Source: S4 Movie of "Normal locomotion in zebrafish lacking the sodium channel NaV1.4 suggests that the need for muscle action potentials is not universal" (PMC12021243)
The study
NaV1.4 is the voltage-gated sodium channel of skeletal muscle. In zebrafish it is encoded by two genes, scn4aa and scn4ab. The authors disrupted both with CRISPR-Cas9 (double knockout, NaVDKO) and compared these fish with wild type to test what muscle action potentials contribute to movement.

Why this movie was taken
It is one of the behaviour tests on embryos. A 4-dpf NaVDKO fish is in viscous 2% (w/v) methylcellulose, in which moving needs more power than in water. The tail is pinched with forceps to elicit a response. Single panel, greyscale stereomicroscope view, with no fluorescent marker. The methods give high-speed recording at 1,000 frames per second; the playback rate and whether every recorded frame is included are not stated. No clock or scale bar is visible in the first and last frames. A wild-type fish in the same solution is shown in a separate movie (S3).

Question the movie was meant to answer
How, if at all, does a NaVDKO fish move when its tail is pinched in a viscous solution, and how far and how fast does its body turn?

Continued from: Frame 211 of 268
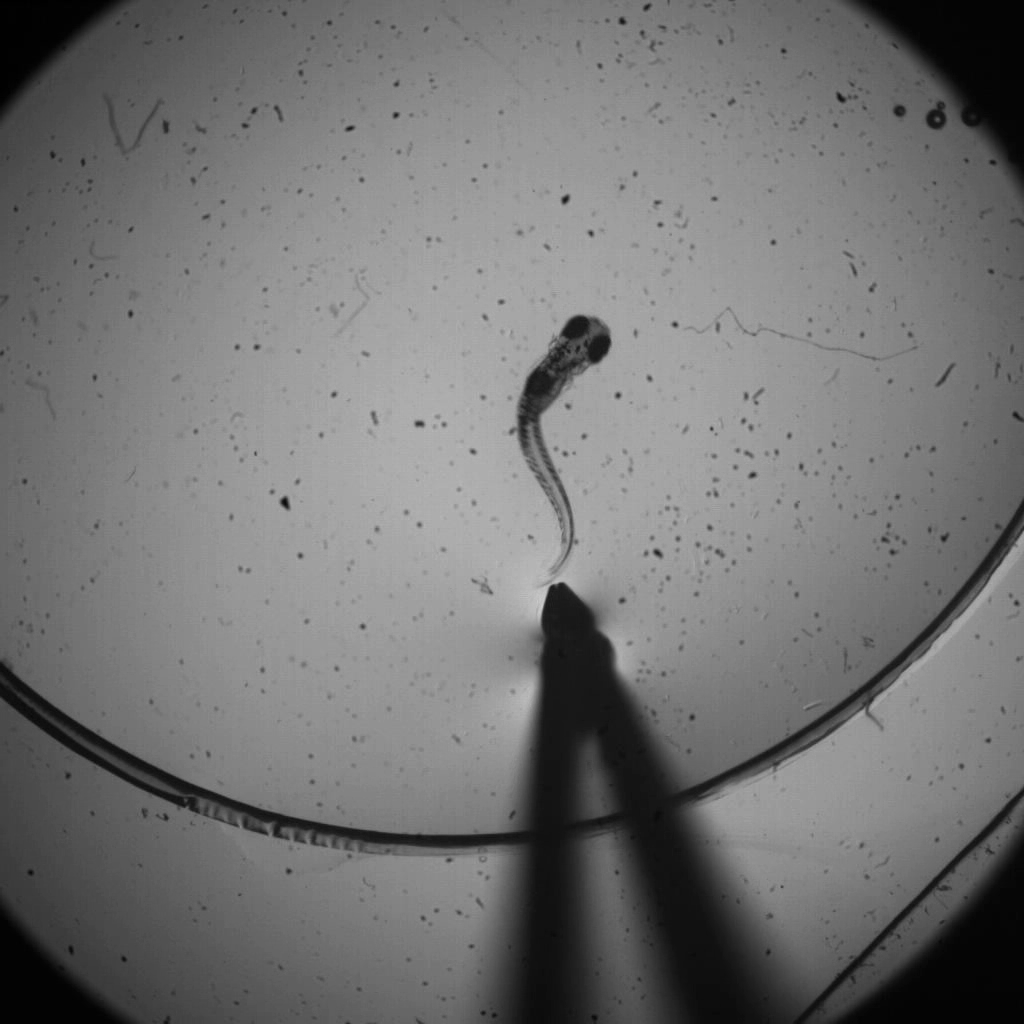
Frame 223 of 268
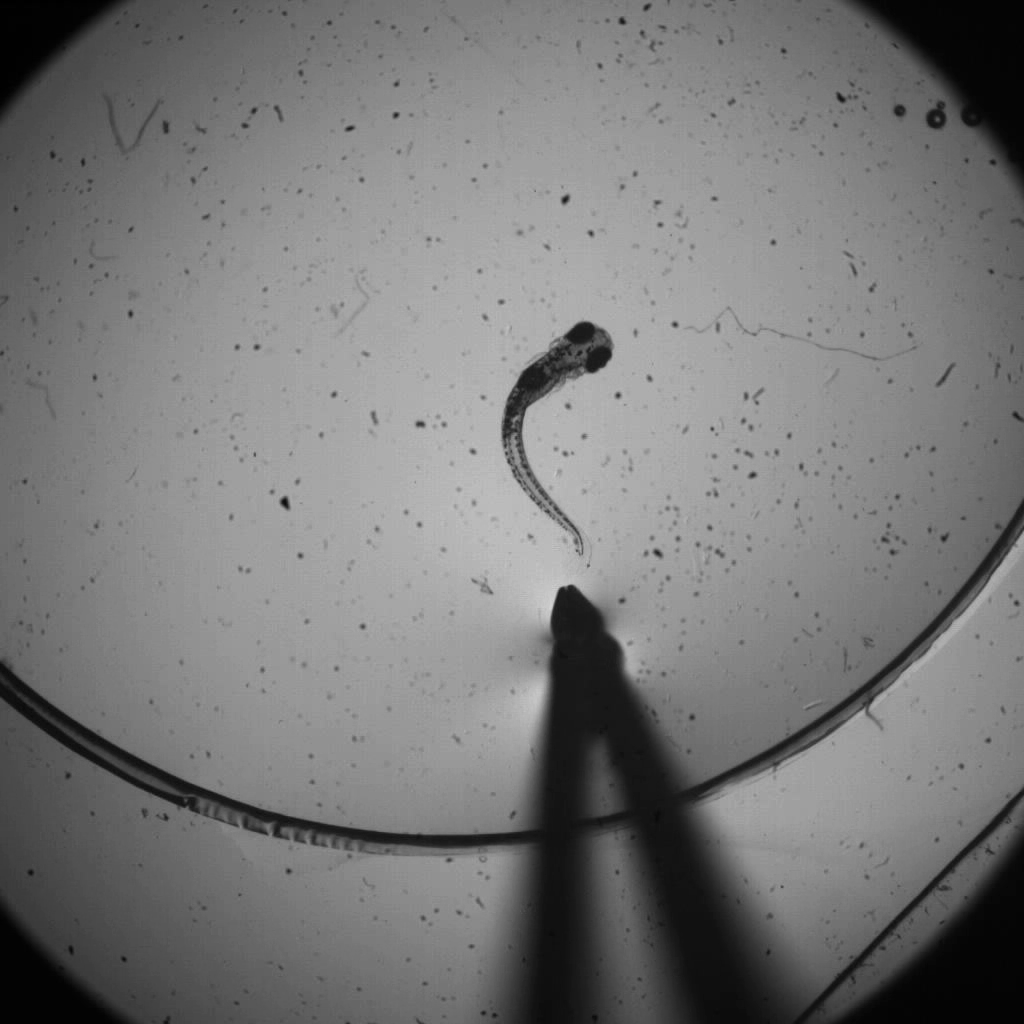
The NaVDKO fish finishes this turn and then nearly stops, so the propulsive rhythm has paused or ended. The head goes from about 45° to roughly 60° from the resting axis by around frame 217, and hardly changes through frame 223.

As the head slows, the bend behind the swim bladder spreads into the mid-trunk and the opposite tail bend shrinks to a small hook at the tip. During earlier holds the wave kept travelling toward the tail, but from about frame 219 the whole body is nearly still, with that hook unfinished. Anterior and posterior myomeres have therefore probably lost their alternating drive together, as at the end of a swimming bout.

The body stays curved. Methylcellulose drag may slow elastic straightening, or some fibres may still be contracting; slow relaxation without NaV1.4 is also possible. The tail has cleared the forceps, so they are not holding it.

Compared with the similar C-shaped hold near frame 184, snout, swim bladder and tail tip all lie slightly farther headward, by roughly 3–9% of body length. The one free cycle between them has therefore probably produced a little thrust, most of it lost to drag.

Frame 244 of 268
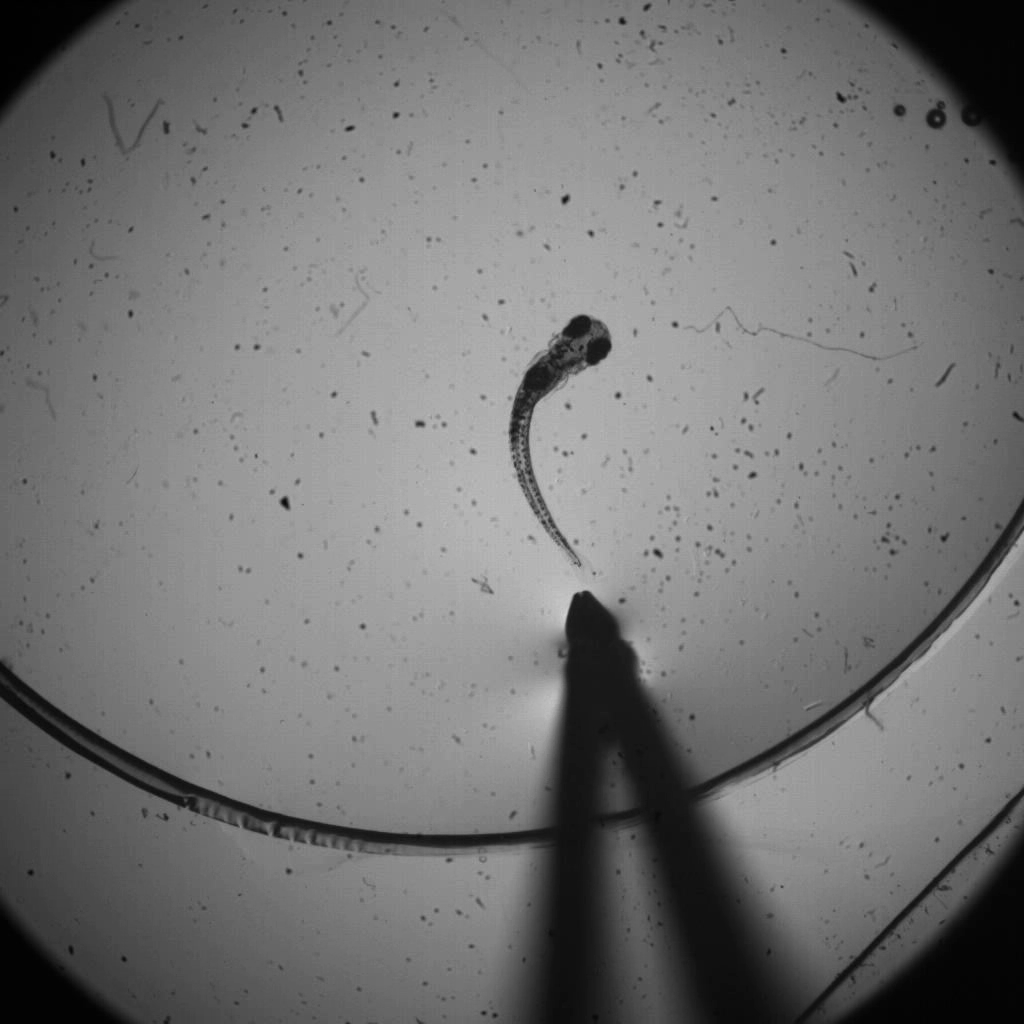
The NaVDKO fish has probably ended its swimming bout: no new bend forms, and the trunk slowly unbends. The head eases back from about 60° to roughly 50° from the resting axis over 21 frames, about 0.4° per frame against the 8–9° of active turns. The small hook at the tail tip opens out, and the trunk curve flattens slightly without any bend travelling along it.

Such slow, whole-body straightening fits elastic recoil of notochord, skin and stretched muscle against methylcellulose drag, after spinal drive to the myomeres has stopped. Slowly decaying contraction on the inner side, perhaps from slow calcium reuptake, could also hold the body back; drag and residual tension can't be separated here. The muscle reversed within a few frames just before, so a general failure to relax without NaV1.4 seems unlikely.

Snout and tail tip shift slightly apart, as straightening alone predicts, so nothing here points to further thrust. This pause already outlasts most earlier holds, though a later bend remains possible.

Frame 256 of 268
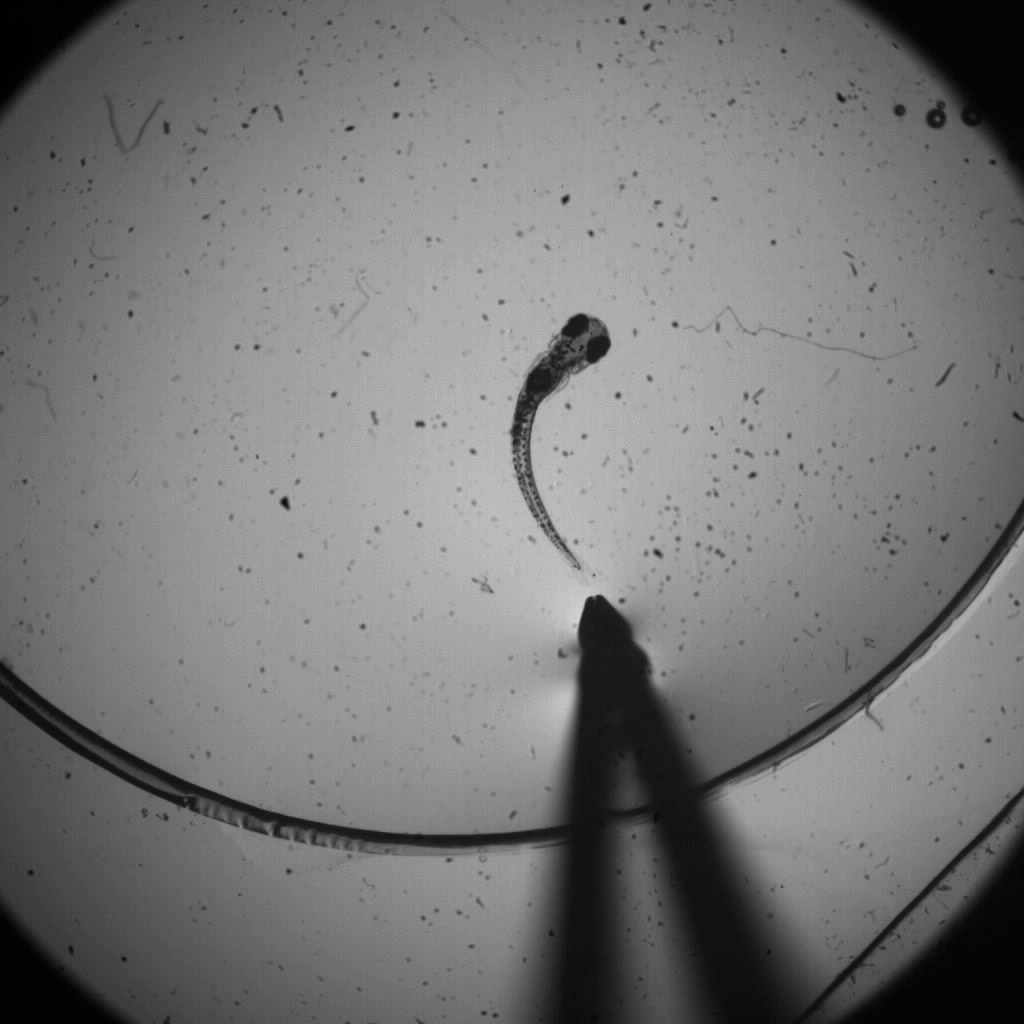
The NaVDKO fish stays quiet: its trunk starts no new bend and only continues its slow unbending. The head eases back by about 4°, to roughly 46° from the resting axis, while the shallow trunk curve opens slightly and no wave passes toward the tail. This supports the end of the bout, since the near-stillness since about frame 219 has lasted roughly as long as a whole earlier cycle.

With motor neurons probably silent, elastic recoil alone seems to be working against methylcellulose drag, and it weakens as the curve flattens, which would explain why the unbending, at about 0.3° per frame, is no faster than before. Faint residual contraction on the inner side remains possible.

The forceps draw slightly away and the tail does not follow, so the fish is not held. It also makes no renewed response to that movement. Body position is otherwise unchanged, so the bout has turned the body strongly but carried it forward only slightly.

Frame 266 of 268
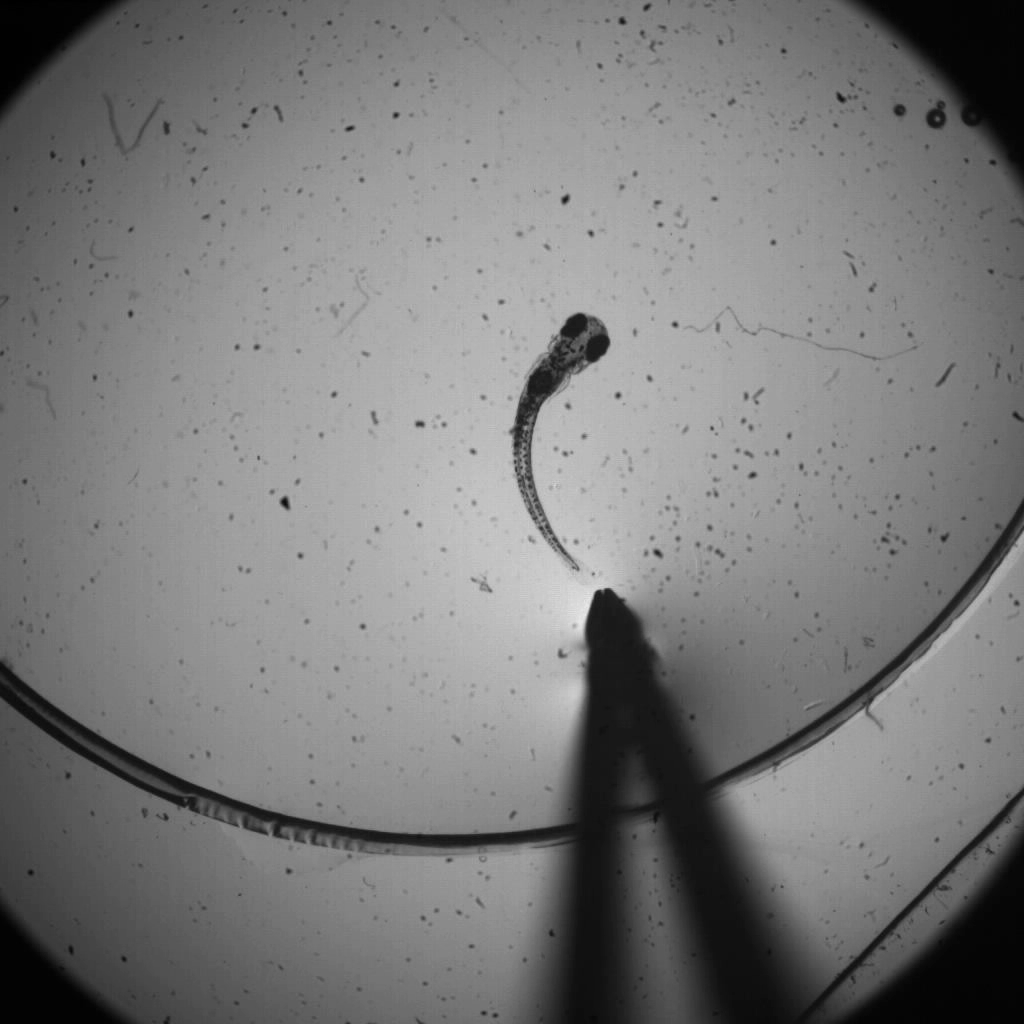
The NaVDKO fish stays quiet, with no new bend forming in its trunk, and goes on unbending slowly: the head eases from about 46° to 43–44° from the resting axis, about 0.25–0.3° per frame, only slightly slower than before. This steady creep fits elastic recoil against methylcellulose drag, although faint residual contraction on the inner side could still be holding the curve. The forceps shift sideways near the tail without touching it or evoking a response, so the spinal circuits have probably stayed silent since about frame 219.

With two frames left, the response appears complete. Without NaV1.4, the trunk muscle made 13 alternating turns within about 210 frames, each reaching about 25–75° from the resting axis and peaking near 7–11° per frame. At 1 ms per frame, that is about 7,000–11,000° per second, against drag, but with only slight forward travel. Synaptic depolarisation may therefore suffice to drive fast bending; whether force is reduced needs the wild-type fish.

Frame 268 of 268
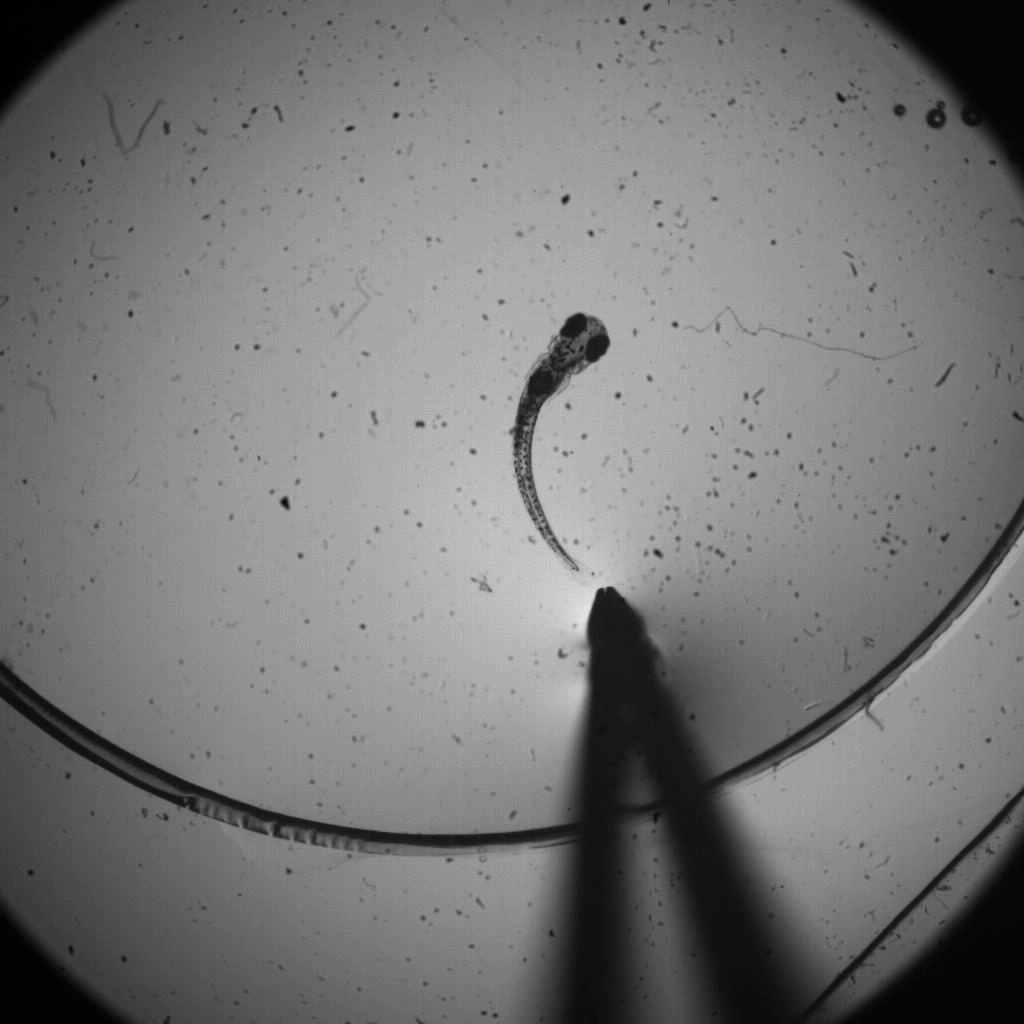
The NaVDKO fish does not visibly change over these last two frames: its trunk keeps the same shallow curve, the head stays about 43° from the resting axis, and only the forceps shift slightly without touching the tail. Motor drive to the myomeres has therefore probably stayed off to the end. At the recent pace of unbending, two frames would move the head by only about half a degree, so the stillness does not mean that recoil has finished; a little contraction may also persist on the inner side.

Trunk muscle without NaV1.4 thus bent the body repeatedly and reversed it quickly. Synaptic depolarisation acting directly on CaV1.1 could explain this, but slow fibres or a residual sodium current remain possible, and the movie cannot tell them apart. In an independent double mutant, isolated adult fast fibres showed no inward current at all (PMC12604801), which makes residual current less likely if the same holds in this larva.

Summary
A tail pinch probably excites sensory neurons, which drive spinal circuits, motor neurons and trunk myomeres. In this NaVDKO fish the muscle still contracts, although it should lack NaV1.4. Synaptic depolarisation acting directly on CaV1.1 could explain this, but the movie shows no voltage or calcium. In an independent double mutant, adult fast fibres had no inward sodium current and escapes were normal (PMC12604801).

The fish lies straight at frame 1, and bending starts at frame 11 as the forceps finish closing. Until about frame 217 its trunk makes 13 alternating turns, each bend travelling toward the tail, which fits myomeres contracting and relaxing in sequence. The cycle lengthens from about 19 frames to 44–47, mostly through holds between turns. The tail slips gradually and comes free around frames 163–169, and alternation continues. Bending nearly stops by frame 219, then the trunk slowly unbends, probably by elastic recoil against drag as motor drive ends. At frame 268 it is still curved.

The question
The NaVDKO fish moves vigorously: it makes repeated, alternating turns. Its head reaches about 25–75° from the resting axis, with up to about 105° from one side to the other. Peak rotation is about 7–11° per frame. Frames 37–47, 71–75, 162–173 and 184–191 show this best.

The movie answers how the fish moves, how far and how fast. The lamp flickers every 8.33 frames with unbroken phase, which fits a 120-Hz flicker filmed at 1,000 frames per second, so each frame is very probably 1 ms and the peak rate about 7,000–11,000° per second. The wild-type fish of S3, timed the same way, starts with similar turns (about 30–60°, cycles of 20–29 ms, similar speed) before it rolls onto its side, where head angles no longer compare. One fish of each kind shows no obvious loss of turning, but cannot exclude a modest one.

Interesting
1. The rhythm slows while turning speed largely persists. Holds lengthen between turns (frames 97–104, 132–141, 149–159, 173–183), suggesting waning spinal drive more than failing contraction. I am moderately sure, though the quick reversal at frames 197–206 breaks the trend. The wild-type cycle also lengthens at first, and thick fluid slows beating in normal larvae (PMC11930232), so early slowing need not come from losing NaV1.4. Motor-nerve recordings with muscle calcium imaging, in both genotypes, would separate drive from slow relaxation.

2. Late turns are uneven: peaks of about 60–75° on one side (frames 174–183, 218) alternate with 28–35° on the other (frames 149–159, 197–199). Uneven spinal drive, posture or release from the forceps could explain this; my confidence is low. Repeated untethered trials and two-sided motor recordings would test it.

3. The free fish bends strongly but gains little ground: between similar holds at frames 184 and 218 its parts shift headward by only about 3–9% of body length. One free cycle is too short to judge thrust; confidence is low. Tracking midline and centre of mass, with measured muscle force, in mutant and wild-type fish at several viscosities would tell.

